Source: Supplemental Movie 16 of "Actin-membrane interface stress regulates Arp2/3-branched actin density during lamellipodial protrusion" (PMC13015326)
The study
The authors use mouse fibroblasts with labelled Arp2/3 complex to ask how adhesion signalling and mechanical conditions affect branched actin at the cell edge and cell protrusion.

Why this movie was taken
It tests local light-driven Rac activation in medium thickened with 0.6% methylcellulose, which raises extracellular viscosity. The same cell was also filmed in standard medium in a separate movie. The cell sits on glass coated with poly-L-lysine, without added matrix protein. It is an Arpc2 knockout fibroblast (4HT-treated) re-expressing ARPC2-HaloTag (JF646 ligand, cyan), which reports the Arp2/3 complex. Red is Tiam1-DH/PH-TagRFPt-SspB, the Rac activator that light recruits to a membrane anchor (Venus-iLID-CAAX, not shown). Single merged panel. The yellow dashed oval on the first frame marks the region lit with 405 nm light between frames; the exact start of stimulation in this movie is not available to us. Printed clock (min:s) 00:00 to 08:18, about 6 s per frame. Scale bar 10 µm.

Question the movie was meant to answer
With raised extracellular viscosity, what do the cell edge and the Arp2/3 signal do when Rac is activated locally, and where?

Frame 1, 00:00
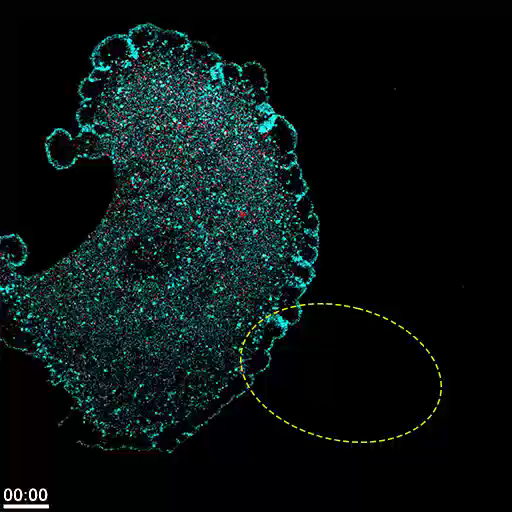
In this fibroblast, Rac at the plasma membrane normally activates the WAVE complex, which switches on Arp2/3. Arp2/3 then nucleates actin branches that push the edge out as a flat lamellipodium, while integrin adhesions brace the network and signal back to Rac. Here the cell sits on poly-L-lysine, which holds it by charge and offers integrins no direct ligand, and the thickened medium adds resistance to edge movement. Light should bring the Tiam1 activator to the membrane in the oval, testing whether local Rac activity is enough to build branched actin and drive protrusion there.

For now the cell has no broad, continuous Arp2/3-rich lamellipodial band. Much of its convex margin is scalloped into rounded lobes with dark interiors and thin ARPC2 rims, which are probably blebs: membrane pushed out by internal pressure, with a cortex re-forming beneath it. Denser ARPC2 patches sit at some bases and junctions between lobes, perhaps small sites of branched assembly or folded cortex. The concave side is smooth, as expected of an edge under tension. Tiam1 is sparse and scattered through the cell body, with no enrichment at the edge inside the oval, so local recruitment is not yet evident. The target edge carries similar lobes, giving an internal baseline against the unlit margin.

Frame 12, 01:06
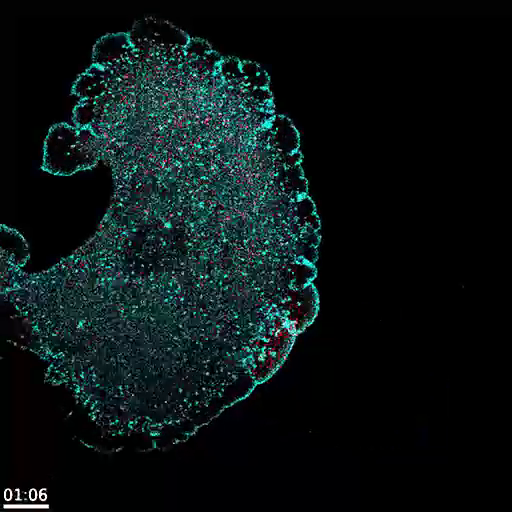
Light has now recruited Tiam1 to the target edge, and the cell responds there within tens of seconds. ARPC2 clusters thicken at the target lobe bases from about 00:24-00:30, just before Tiam1 stands out inside the lobes at 00:36-00:42; a little Rac activator, below what we can see, may be enough to engage WAVE and Arp2/3. Both signals then strengthen while the rest of the cell keeps its sparse scatter. By 01:06 the edge lies about 2-3 µm farther out and the two lower target lobes have merged, though a notch still separates them from the lobe above. Neither thick medium nor poly-L-lysine blocks this early response.

This is not yet a classic lamellipodium: ARPC2 forms a thin rim and a basal cluster, with a Tiam1-rich but ARPC2-poor zone between. Internal pressure may still inflate the lobes while branched actin reinforces their membrane. The rim also strengthens along the adjoining lower flank, suggesting some spread of active Rac. Unlit margins stay scalloped, although a few distant lobes also enlarge, so edge movement alone is not specific to light.

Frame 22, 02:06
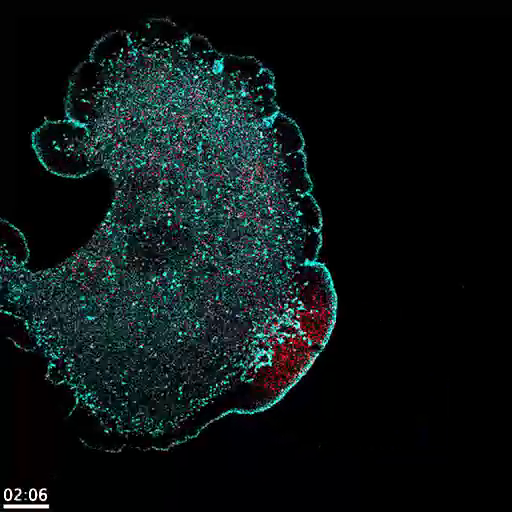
Sustained Rac activation is now turning the lit edge from separate lobes into one continuous, advancing front. The remaining notch between the target lobes smooths out by about 01:24, and the lobe just above joins by 01:36. The front then gains roughly 4-6 µm over the minute despite the viscous load, and its ARPC2 rim becomes thicker and unbroken. That favours Arp2/3-built, lamellipodium-like protrusion over simple bleb inflation, although pressure may still contribute.

Tiam1 accumulates across the newly gained area, probably on the membrane of a spreading sheet. ARPC2 clusters persist behind it, near the former lobe bases, so branched actin may form or remain there while a second pool works at the tip. The adjoining lower flank bulges outward too, consistent with lateral spread of active Rac or Tiam1.

Unlit lobes also enlarge and some merge, but without Tiam1 enrichment and with thinner ARPC2 rims; the strong, continuous rim is the local response.

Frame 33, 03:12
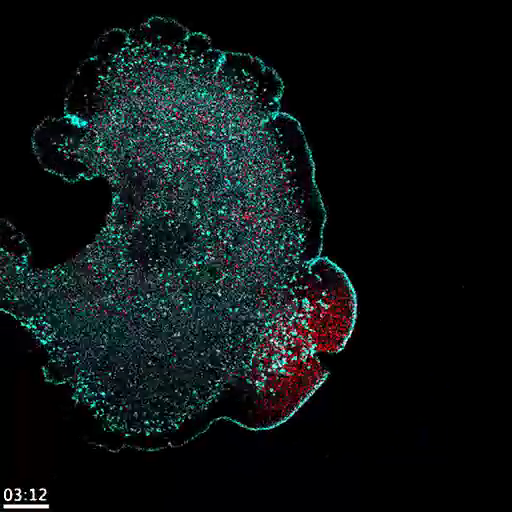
Under sustained local Rac activation the lit front keeps advancing, but it no longer moves as one sheet. It gains another 3-4 µm over about a minute, still bordered by a strong ARPC2 rim, so Arp2/3-driven protrusion continues against the viscous load. A tiny Tiam1-poor gap already lay behind the rim at 02:06. The edge dents there by 02:30, opens around 02:36-02:48 and becomes a cleft between two lobes. The cleft's inner end barely moves while both sides advance, suggesting a stalled or tethered spot. Local detachment or lifting from the imaged plane could look similar, and the ARPC2 rim weakens along its walls.

Tiam1 now reaches farther back among the basal ARPC2 clusters, some of which lie farther forward, perhaps marking branched actin on the ventral membrane.

Unlit lobes just above also fuse into one smooth margin, but advance only slightly, with a thin rim and no Tiam1 enrichment. Smoothing alone is therefore not specific to light; the larger advance and strong rim are.

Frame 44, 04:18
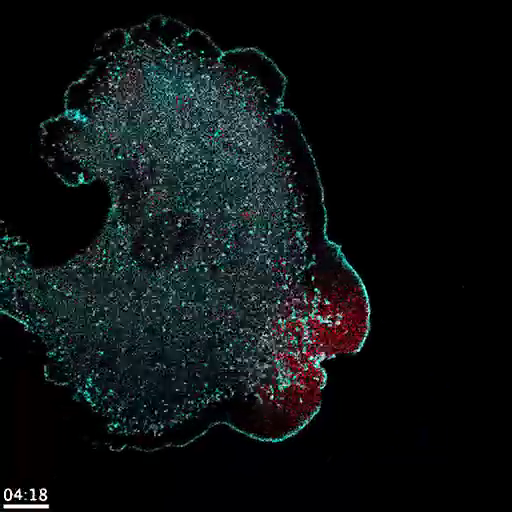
The lit front is still advancing, but more slowly and unevenly. Its upper lobe gains roughly 3 µm behind a continuous ARPC2 rim, so sustained Rac signalling still supports Arp2/3-rich protrusion. Rising membrane tension, viscous load or limited actin supply could explain the slowing. The lobe also takes in the notch beside the unlit margin, forming one shoulder where Tiam1 is weaker, so protrusion spreads sideways.

The lower lobe shows that Tiam1 recruitment does not guarantee advance. Its pointed corner beside the cleft withdraws and rounds around 03:36-03:54, while its underside bulges outward by about 2-3 µm. Weak anchorage is one possible cause. A small ARPC2-rimmed bulge then appears at the cleft by 04:18, perhaps renewed assembly or a bleb; the cleft's inner end stays put.

The ARPC2 cluster zone shifts forward by several micrometres as its rear thins, so it follows the front rather than marking fixed former lobe bases. Away from the light, one lobe shrinks and others change little.

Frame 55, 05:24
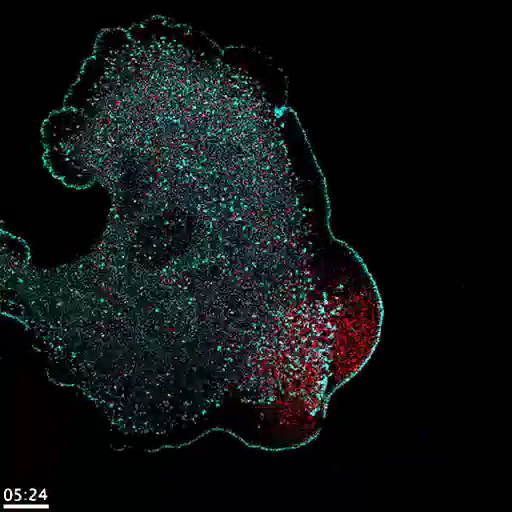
The cell repairs its split front while Rac stays active: the cleft fills within about 25 s. The upper lobe sweeps sideways across it as the small bulge at its mouth disappears, leaving only a shallow notch by 04:42. The stalled cleft end I described was therefore not a permanent tether. Branched assembly in the upper lobe probably bridged the gap, although lifted membrane settling back into the imaged plane could contribute.

The upper lobe advances by about 2.5-3 µm behind a strong ARPC2 rim, so it keeps going but continues to slow gently. The lower lobe's cleft-facing side barely moves and Tiam1 weakens behind its underside, while that underside gains roughly 2 µm. A bright ARPC2 wall forms at the notch by 05:12, beside a new Tiam1-poor gap, perhaps another weakly attached spot.

ARPC2 clusters advance again and now end along a sharper line, still separated from the rim.

Away from the light, the long margin creeps about 1 µm, and the lobe above it loses rim ARPC2 as a patch brightens at its base, without comparable protrusion.

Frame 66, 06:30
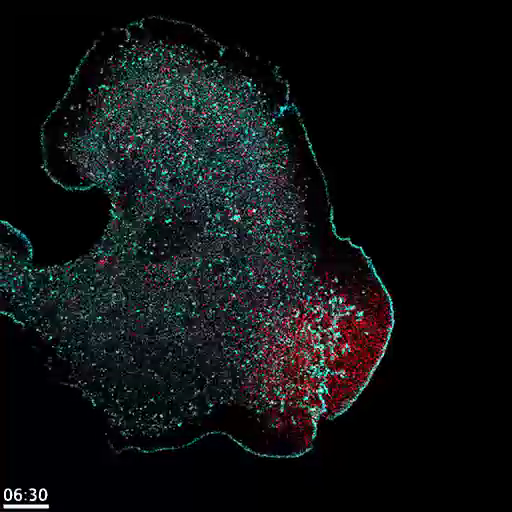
The Rac-driven front keeps protruding, but growth now shifts toward the lower flank of the upper lobe. That flank advances about 3-4 µm and the tip about 2 µm, whereas the Tiam1-poor upper shoulder gains only a little over 1 µm, so the round lobe becomes angular. The ARPC2 rim stays continuous, including on the slow shoulder, so having a rim does not by itself set the speed. Uneven Rac activity or membrane tension may set the direction.

The Tiam1-poor gap shrinks but is still visible at about 06:00, then fills by about 06:18, so it was a transient spot rather than a lasting weak attachment. Tiam1 weakens further behind the lower lobe's underside, and its cleft-facing side withdraws 1-2 µm at the junction while the underside creeps outward, leaving a new notch.

The ARPC2 cluster line breaks up: its upper part extends forward, but its lower part stays as a bright chain while the edge moves away. That weakens my view that clusters simply follow the front.

On the far unlit side, lobes merge into a smooth, thin-rimmed margin by 06:06 without Tiam1, probably by bleb fusion.

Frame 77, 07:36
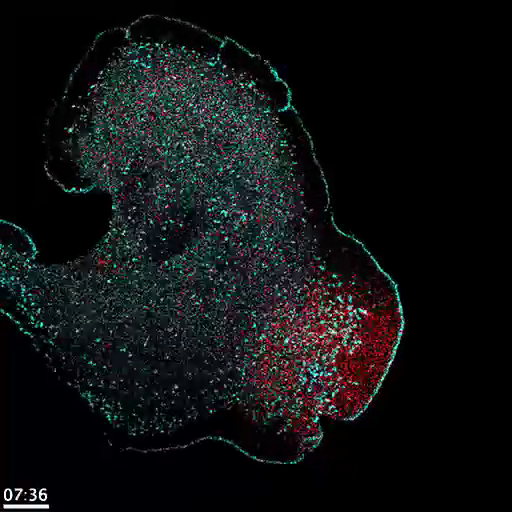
Sustained Rac activation keeps the upper lobe protruding across a broad front, but more slowly on the lower flank, where the gain falls to about 2-3 µm; the tip adds roughly 2 µm, holding its recent pace. The Tiam1-poor upper shoulder continues at about 1 µm, so an edge with little recruited activator still creeps. Active Rac may spread beyond the recruited activator, or the sheet may pull or push its neighbour along.

The chain of ARPC2 clusters breaks into scattered patches by about 07:00. The zone's forward limit moves only about 1-2 µm in its upper part and hardly at all behind the lower flank, so the gap to the rim widens there. Clusters therefore follow the front unevenly and with delays, probably by turnover and new assembly rather than by sliding with the edge.

The lower lobe's cleft-facing side crumples into small ARPC2-rimmed bulges by 07:36, perhaps blebs or folded membrane, while its underside creeps about 1 µm.

Away from the light, the upper lobes regain a clearer scalloped ARPC2 rim without net advance, suggesting cortex re-formation, and the recently smoothed far margin dims and withdraws about 1 µm.

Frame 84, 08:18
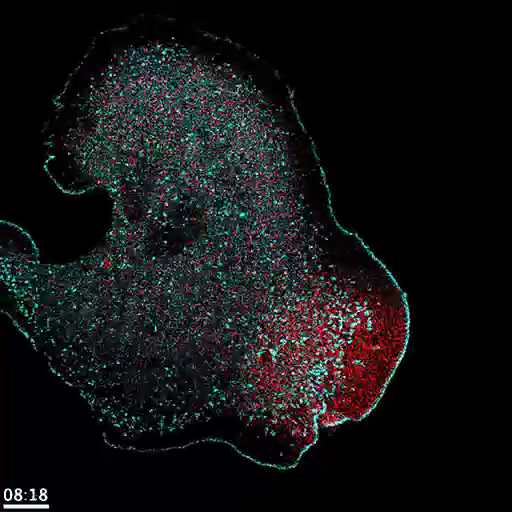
The Rac-driven front is still advancing as the movie ends. Its tip and lower flank gain roughly 1-1.5 µm in 42 s, close to the recent pace at the tip, and the upper shoulder about 0.5 µm. The ARPC2 rim remains unbroken, so sustained signalling still supports edge-localised Arp2/3 under viscous load. The basal ARPC2 clusters stay separate from the rim and barely shift forward.

The lower lobe's crumpled side pulls into a smooth, concave edge by 08:06-08:18, while a bright ARPC2 wall builds at the notch. Small blebs or folds were probably absorbed under tension, with branched actin or stacked membrane at the junction. Its underside advances by 0.5-1 µm.

Unlit upper lobes lose their junctions and rim ARPC2 around 08:00, merging into a faint, smooth margin with little net advance. The cortex re-formation I suggested was therefore short-lived; renewed membrane-cortex separation is one possibility, though ARPC2 alone does not report it and edge lifting could also dim the rim. Overall, the large, lasting protrusion with a strong ARPC2 rim is concentrated where Tiam1 is recruited, and unlit edges mainly cycle through bleb-like changes.

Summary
Membrane-recruited Tiam1 activates Rac, which normally engages WAVE and Arp2/3 to build branched actin that pushes the edge outward. Poly-L-lysine gives integrins no direct ligand, and methylcellulose adds viscous load. At 00:00 the fibroblast has a scalloped, probably blebbing margin with thin ARPC2 rims.

ARPC2 strengthens at the target edge from about 00:24-00:30, and Tiam1 becomes distinct there at 00:36-00:42. By 02:06 the lit lobes have become one front with a continuous ARPC2 rim. A cleft splits it from about 02:36 and fills by 04:42. The upper lobe advances until 08:18, ending roughly 24 µm beyond the starting edge; its tip slows from nearly 5 µm/min before 02:06 to about 2 µm/min after 05:24. The lower lobe loses Tiam1 behind its underside, which still creeps outward while its cleft-facing side withdraws. ARPC2 clusters behind the rim move forward unevenly. Elsewhere, lobes swell, fuse and fade, with little lasting advance.

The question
Local Rac activation drives sustained protrusion despite the viscous load, with a strong ARPC2 rim at the lit edge and a second ARPC2 zone behind it. The response appears by 01:06, is clear at 02:06, and persists at 04:18, 06:30 and 08:18. The rim spreads several micrometres onto the upper shoulder, outside the drawn oval, whereas the unlit convex margin gains only about 0-5 µm and its rim stays thin.

For this cell, the movie answers clearly what happens and where. The standard-medium movie of the same cell suggests what viscosity adds: there the lit edge also gains Tiam1 and ARPC2, but moves only about 3 µm in over 8 minutes. Viscosity may therefore help branched actin become protrusion, not merely resist it. This is one cell, and its shape and probably its history differ between the movies. In other cells, raised viscosity alone promotes Arp2/3-dependent lamellipodia (PMC9646524), and fibroblasts in this study spread over tens of minutes after methylcellulose without light. The light's exact onset here is unknown.

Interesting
1. Two ARPC2 pools form: an edge rim and basal clusters, separated by a Tiam1-rich, ARPC2-poor zone (02:06-08:18). In standard medium ARPC2 instead fills the lit zone up to the edge. The separation is clear, but its meaning is not. The clusters might be ventral branched actin, endocytic sites or membrane folds. TIRF with actin, WAVE and clathrin markers, plus Arp2/3 inhibition, could distinguish these.

2. Unlit lobes fuse into smooth margins whose ARPC2 rims fade, beginning by about 02:06 at the top of the cell; by 06:30 they are roughly half as bright or less, while body ARPC2 falls about a fifth and the lit rim stays strong. Bleaching alone is therefore unlikely, and unlit rims in the standard-medium movie fade only about a tenth. The lit front may compete for Arp2/3 or relieve pressure, but edge lifting or ongoing adaptation to viscosity could explain it. Confidence in the cause is low. Unlit and Tiam1-free controls, with membrane and myosin markers, would test this.

3. Tiam1 and advance do not match point for point: the upper shoulder keeps a rim and advances slowly with weak Tiam1, while the lower lobe's underside loses Tiam1 yet creeps outward. The mismatch is fairly certain; Rac diffusion, tension or pressure are guesses. Both regions lie partly outside the oval. A Rac biosensor, tension probe and shifted light spot could separate these causes.

